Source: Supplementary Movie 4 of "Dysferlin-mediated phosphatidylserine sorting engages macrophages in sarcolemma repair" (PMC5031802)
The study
The authors wound the surface membrane of single muscle fibres in living, anaesthetised zebrafish embryos (3 to 5 days old) with a two-photon laser, film what follows, and study the proteins, lipids and cells involved.

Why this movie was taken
It is part of the long-term filming of wounded fibres, and relates to the fibres with lesions larger than 4 µm. Trunk muscle fibres express annexin A2a fused to mOrange (AnxA2a-mO, red) from an injected plasmid. The transgene Tg(mpeg1:GFP) marks macrophages (green). No gene knock-down is mentioned for this movie. In a related figure the authors note that red signal bleeds into the green channel. Single panel, red and green merged. Overnight recordings were made as confocal Z-stacks of 40 to 90 µm. The printed clock runs from 0 to 1025 min, about 5 min per frame if evenly spaced. Scale bar 4 µm according to the caption.

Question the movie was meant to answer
What happens to wounded muscle fibres over many hours, and what, if anything, do macrophages do around them?

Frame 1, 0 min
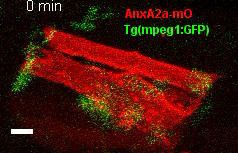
Trunk muscle fibres in a living zebrafish embryo are long, multinucleate cells that pull on the connective-tissue myosepta at the borders of each segment. Here at least two or three neighbouring fibres carry AnxA2a-mO and run side by side, their slanted ends probably marking those attachments. In intact fibres, annexin A2a is largely spread through the cytoplasm and below the sarcolemma. When the membrane tears, calcium floods in and annexins bind exposed acidic phospholipids, helping to build a plug, as known from other work. Macrophages, reported by mpeg1:GFP, patrol the tissue and clear debris. The experiment asks whether fibres with large lesions survive for hours, and whether macrophages tend them or remove them.

The upper fibre still looks continuous and evenly filled with annexin, with a straight edge. The lower fibre material is patchier and ragged on its lower side, with a few brighter clumps, which probably reflects damage already done, although no lesion or compact repair patch can be identified with certainty. Macrophages are already close: one elongated cell lies at one fibre end, another presses along the lower flank, and others sit nearby. Mixed signal over the fibres could be overlying macrophages in the projected depth or annexin bleed-through, so contact is unproven.

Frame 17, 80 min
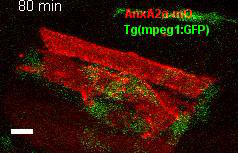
The lower fibre is now losing its middle while macrophages settle into it, which fits clearance of dying muscle better than resealing. mpeg1:GFP cells spread from its flank across the damaged stretch in the first 40 min. The annexin there then broke into clumps and, by about 55-65 min, a rounded body with a bright rim and core. By 80 min that body is no longer distinct and the lower margin is eroded, leaving dim gaps occupied partly by macrophages. Phagocytosis of annexin-laden fragments is likely, but the fibre may also be disintegrating on its own, and engulfment isn't resolved.

The neighbouring fibre stays continuous. Macrophages extended processes over it, one crossing near its end at 40 min, then withdrew, so they seem to survey it and stay only at damaged muscle. Because this equally bright fibre carries little GFP signal, bleed-through alone cannot explain the persistent signal in the lower fibre. Other macrophages now line the far fibre ends, probably along the myoseptum.

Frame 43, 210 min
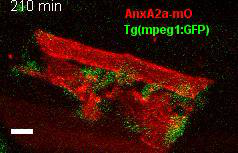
The damaged fibre has now broken into two stumps, each still holding annexin near its own end of the segment, so the middle did not reseal. The break finished early: annexin in the middle was down to about background by 90-105 min, leaving a gap largely empty of AnxA2a-mO that hardly changed afterwards. One stump gathered into a rounded, brighter lobe at the gap by 165-210 min. That could be retraction of hypercontracted myofibrils, which torn fibres show in other systems, so macrophages need not have removed all the missing material.

The macrophages moved from the middle of the lesion to its border with the neighbouring fibre, and others stayed by the stump at the far fibre end. Annexin signal mixed with or flanking these GFP-positive cells probably includes engulfed debris, though overlap in depth remains possible. By 190 min a second small gap had opened beside one of them, which fits local clearance. The neighbouring fibre stays continuous despite this contact, so removal still appears selective for damaged muscle.

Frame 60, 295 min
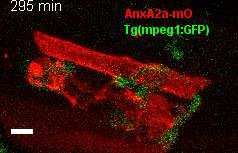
The stump at the near fibre end is now collapsing toward its outer attachment, with no resealing. Its lobe at the gap rounded into a compact annexin-rich ball by 250-270 min, with faint mpeg1:GFP at its edge. Between 270 and 280 min the ball probably slid along the stump to its outer end, about a third of the fibre's length, because a bright round body of the same size appeared there while the gap end thinned to a tapering remnant. Recoil of the torn end could do this, and so could pulling by macrophages, which had gathered beyond that end and touched it as the ball arrived. By 295 min that end is a rounded, compartmented mass mixing GFP and annexin, probably a macrophage loaded with muscle debris, although hypercontracted muscle beneath a macrophage could look similar. Thin annexin strands spanning the gap may be remnants of the old fibre surface.

The opposite stump persists, but its lower margin is eroding. Macrophages beside it have stretched into a line along the probable myoseptum. Another now overlaps the neighbouring fibre, whose annexin looks patchier there; the fibre remains continuous, so this doesn't yet show damage.

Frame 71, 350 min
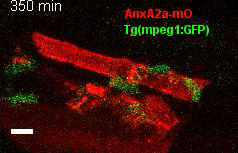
The stump at the near fibre end has now come apart and been emptied, with macrophages handling at least some of the pieces. By 305 min the compartmented mass had separated into rounded annexin-rich bodies, which sat clustered within or against mpeg1:GFP cells until 330 min. Between 330 and 340 min this end emptied abruptly as the pieces parted in opposite directions. One macrophage moved outward beyond the old attachment with annexin signal in or on it, probably ingested muscle, although engulfment is still not resolved in depth. A second annexin body, still joined to the strands across the gap, moved inward as the strands went slack and became fragments nearer the opposite stump. Recoil fits this best, because the macrophage touching that body at 340-345 min lay on its outer side and then left outward without it; it may have helped cut it loose.

The opposite stump is smaller, with macrophage signal across it. The line of macrophages along the probable myoseptum has dispersed, and one now overlaps the neighbouring fibre's end. That fibre's middle has developed bright, ring-like annexin clumps between macrophages, with a notched upper edge beyond them. This may be early damage, which would weaken the earlier reading of selective removal, but overlying debris-laden macrophages could look similar.

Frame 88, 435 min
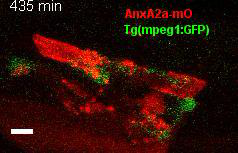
The neighbouring fibre has now broken too. Its clumped middle lost annexin slowly until about 405 min, then parted by 420 min, leaving two stumps and a few annexin-rich fragments between them. The earlier reading that this fibre was being spared no longer holds, so the clumps at 350 min were probably early damage. It may have been wounded itself and failed late, or been injured by events next door; the frames can't separate these.

Macrophages were at the site before the break, so they could have helped cause it or been answering a dying fibre. A compact annexin body left the edge of the first fibre's remaining stump after 380 min and reached the breaking fibre by 405 min, where it merged into a GFP-mixed mass, probably as cargo. Beyond the old attachment, one macrophage keeps GFP around an annexin core from 365 min onward, the best sign yet of ingested muscle. The first fibre's remaining stump is fragmenting.

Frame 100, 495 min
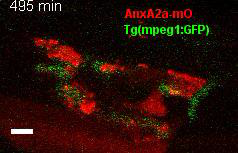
The neighbouring fibre's stump at the near end is now being taken apart, so its break is leading to removal rather than resealing. Annexin there was still smooth at 435 min except at the torn tip, where a macrophage sat. The stump then shortened from that tip and turned granular by 465-475 min, and between 475 and 495 min its attached end thinned and broke up. That order fits phagocytosis working inward from the break, although internal breakdown of the fibre could add to it. The opposite stump shrank less and keeps a sharp outer edge, with one macrophage against its torn end.

The annexin-carrying macrophage beyond the old attachment probably re-entered the lesion by 455 min, so loaded cells may keep working. In the first fibre's territory, scattered strands gathered beside GFP-positive cells into a compact annexin mass, which suggests collection of debris. The first fibre's remaining stump lost its lower clumps, but a wedge persists. At the far end, a rounded macrophage stretched along the probable myoseptum by 495 min.

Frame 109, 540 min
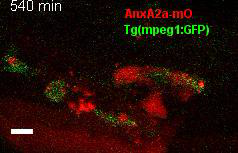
The neighbouring fibre's near-end stump has lost its attachment and crossed the gap. The annexin fragment beyond it moved first, from about 495 min; the stump followed, made its largest step between 505 and 510 min, and lay as a compact mass near the opposite stump by 515 min, having covered about a third of the fibre's length in some 20 min. A freed elastic fibre should move fastest at once, so this slow start fits stepwise loss of attachment or traction better than one sudden recoil. Macrophage signal lay between the fragment and the stump throughout, so dragging is plausible but not shown. A piece of the stump's attached end stayed behind, became mixed with GFP by 510 min, and went outward past the old attachment with a macrophage, a clear case of probable cargo.

The opposite stump kept its sharp upper edge until about 520 min. mpeg1:GFP signal then spread over it, and by 540 min it was a thin, granular band with about half the annexin it had at 500 min, which fits rapid phagocytic dismantling.

Another macrophage crept along the first fibre's territory with an annexin body. A third rounded up and separated from fragmenting annexin clumps. The first fibre's wedge persists.

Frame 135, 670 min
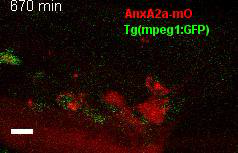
Macrophages are now clearing the last of the neighbouring fibre, with no sign of resealing. The macrophage spread over the opposite stump left it between 545 and 555 min, stretching down along the probable myoseptum with an annexin strand drawn out behind it and an annexin body at its edge afterwards. The stump left behind held only about a quarter to a third of the annexin present at 500 min, so this departure probably carried muscle away. The remnant shortened again at about 590-600 min, and by 670 min only a thin hook with one bright body remained, with a macrophage working between it and the first fibre's wedge. The neighbour's detached stump separated from this remnant by 560 min, rounded up, then shrank and drifted toward the first fibre's territory with mpeg1:GFP along its flank.

At the near end, the rounded macrophage stretched into the annexin debris, which became a smaller, GFP-mixed mass. The outer macrophage ringed an annexin core at 625 min that was less distinct by 670 min, perhaps through digestion. The wedge persists despite macrophage contact, so clearance remains uneven.

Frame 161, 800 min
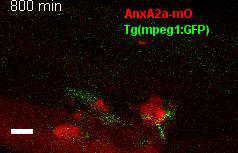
The last muscle remains are being gathered and redistributed by macrophages, still with no resealing. The neighbouring fibre's final hook was faint by 685-690 min; a GFP-mixed remnant lay against the wedge until about 725 min and was gone by 740 min, completing the loss of its attached ends. Its detached stump slid against the first fibre's wedge by 710 min and probably formed the second lobe there. A thin mpeg1:GFP process stretched from that lobe toward the near end by 755 min. The lobe came away at 755-760 min, travelled along the first fibre's territory, broke up briefly at 775-780 min and reached the near end by 785-790 min, about two thirds of a fibre length in 30 min. It then turned back part of the way by 800 min. The reversal argues against recoil and for macrophage transport, although little GFP surrounds the body.

At the near end, a macrophage enclosed an annexin core at 715 min, carried it outward by 745 min, paused, then carried it back toward the lesion by 800 min. The outer macrophage left. The wedge, without the lobe, is about the size it was before the lobe joined it, with a macrophage against a bright annexin body at its edge. The dimmer fibre below stays continuous, so macrophage presence alone doesn't destroy muscle.

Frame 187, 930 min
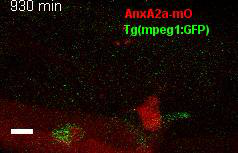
Macrophages are exporting the last loose debris, and one has swept over the first fibre's wedge without dismantling it. From 805 to 815 min a macrophage lay across the wedge's lower side with long processes reaching both ways, then drew back as a bright arc by 820 min. A bright annexin strip stood apart from the wedge at 820 min, lay beneath it mixed with GFP from 830 to 905 min, and left soon after. It may be debris already held at the wedge's edge at 800 min or a piece pulled off, but the wedge lost no clear area, so most of it resisted this contact. The wedge stays smooth, so it may be a sealed remnant or simply not yet dismantled. In laminin-deficient zebrafish, detached fibres can keep an intact surface and survive for days (PMC6858319).

The large annexin body at the near end moved outward between 805 and 820 min and shifted back and forth there. At 835-845 min it had mpeg1:GFP along its flank, and bodies lingered at that end until about 910 min, then were gone by 920 min. This supports carriage by macrophages, although identity between frames is uncertain. One macrophage stretched over the dim fibre from 865 min, then rounded around a faint annexin patch, possibly digesting cargo; that fibre remains continuous.

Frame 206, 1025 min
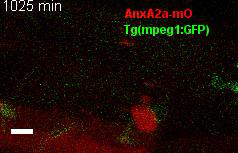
Macrophages are still exporting muscle debris, while the first fibre's wedge rounds up in place. The macrophage on the dim fibre wrapped GFP around an annexin core at 935-945 min. By 960 min a similar annexin body trailed a GFP process toward the near end, and by 980 min body and macrophage signal lay together at the edge of view. This is among the clearer signs of carried cargo, and the dim fibre left behind stays continuous.

The wedge kept its area and its place beside the probable myoseptum, but its tip changed. The tip was already narrow when a macrophage crossed it at 955-960 min and moved off past the myoseptum; it then thinned to a faint neck by 1000-1010 min. By 1025 min the wedge was a smooth oval with a small bud, and a macrophage lay along its flank. Rounding could mean lost tension at the tip or nibbling there, but the wedge didn't shift, so full detachment isn't shown; a sealed remnant remains possible.

Over 17 hours, then, neither broken fibre visibly resealed, and macrophages probably removed most of their remains.

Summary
Muscle fibres hold tension between myosepta, and macrophages survey them and clear dead material. At 0 min the lower AnxA2a-mO fibre was already ragged with macrophages beside it, while its neighbour looked intact. The damaged fibre lost about half the annexin in its middle by 80 min, and the gap changed little after about 105 min. Its near-end stump rounded, shifted outward at 270-280 min, fragmented among mpeg1:GFP cells and was gone by about 340 min. The neighbour developed annexin clumps around 350 min and parted at about 415-430 min. Its near-end stump detached and crossed the gap over some 20 min from 495 min, with macrophages along its path. Its opposite stump lost most of its annexin between 500 and 550 min while a macrophage covered it and then left, and was gone by about 740 min. From about 365 min, macrophages surrounded or travelled with annexin bodies, and most loose debris had left by 980 min. One wedge of the first fibre persisted, rounding into an oval by 1025 min. Fibre breakdown and phagocytosis therefore probably acted together, perhaps with tension.

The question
The movie answers partly. Both bright fibres broke and were almost entirely lost, with no visible resealing (compare 0, 295, 495, 670 and 1025 min). A dim fibre did not fade and the wedge kept its brightness, so bleaching cannot explain the loss. Macrophages arrived early, stayed at damaged muscle and probably ingested and carried off debris. GFP around annexin cores at 625, 715 and 935-945 min, and an annexin body carried along the segment and partly back at 755-800 min, are the best evidence. Annexin bleed-through is weak here: bright muscle without macrophages shows little GFP signal. Engulfment is still not resolved in depth. The frames don't show whether macrophages hastened fibre death or only cleared dying fibres. The wounding, lesion size and an unwounded or macrophage-free control are not shown.

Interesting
1. The neighbouring fibre failed hours after the first, after clumping beside macrophages. Annexin also clumps in a dying fibre with a large lesion in this study's Supplementary Movie 2, so this could be delayed death from its own wound, or injury spread by lost support or macrophages. I'm confident of the delay, not the cause. Wounding one fibre beside calcium- and membrane-labelled neighbours, with and without macrophages, would test this.

2. One wedge outlasted every other stump and kept its area for about nine hours, even after a macrophage spread across it at 805-815 min. It may have sealed, kept its attachment, or lacked "eat-me" signals; detached fibres in laminin-deficient zebrafish can stay sealed for days (PMC6858319). Its persistence is clear, the reason a guess. A phosphatidylserine sensor and a membrane-impermeant dye would distinguish sealed from exposed remnants.

3. Macrophages appeared to leave with annexin cores, and some cargo was carried back into the lesion, suggesting that export is not one-way. I'm moderately sure of carriage, but unsure of individual identity between frames. Photoconverting single macrophages, with a pH-sensitive muscle label and faster three-dimensional imaging, would follow identity, uptake and digestion.

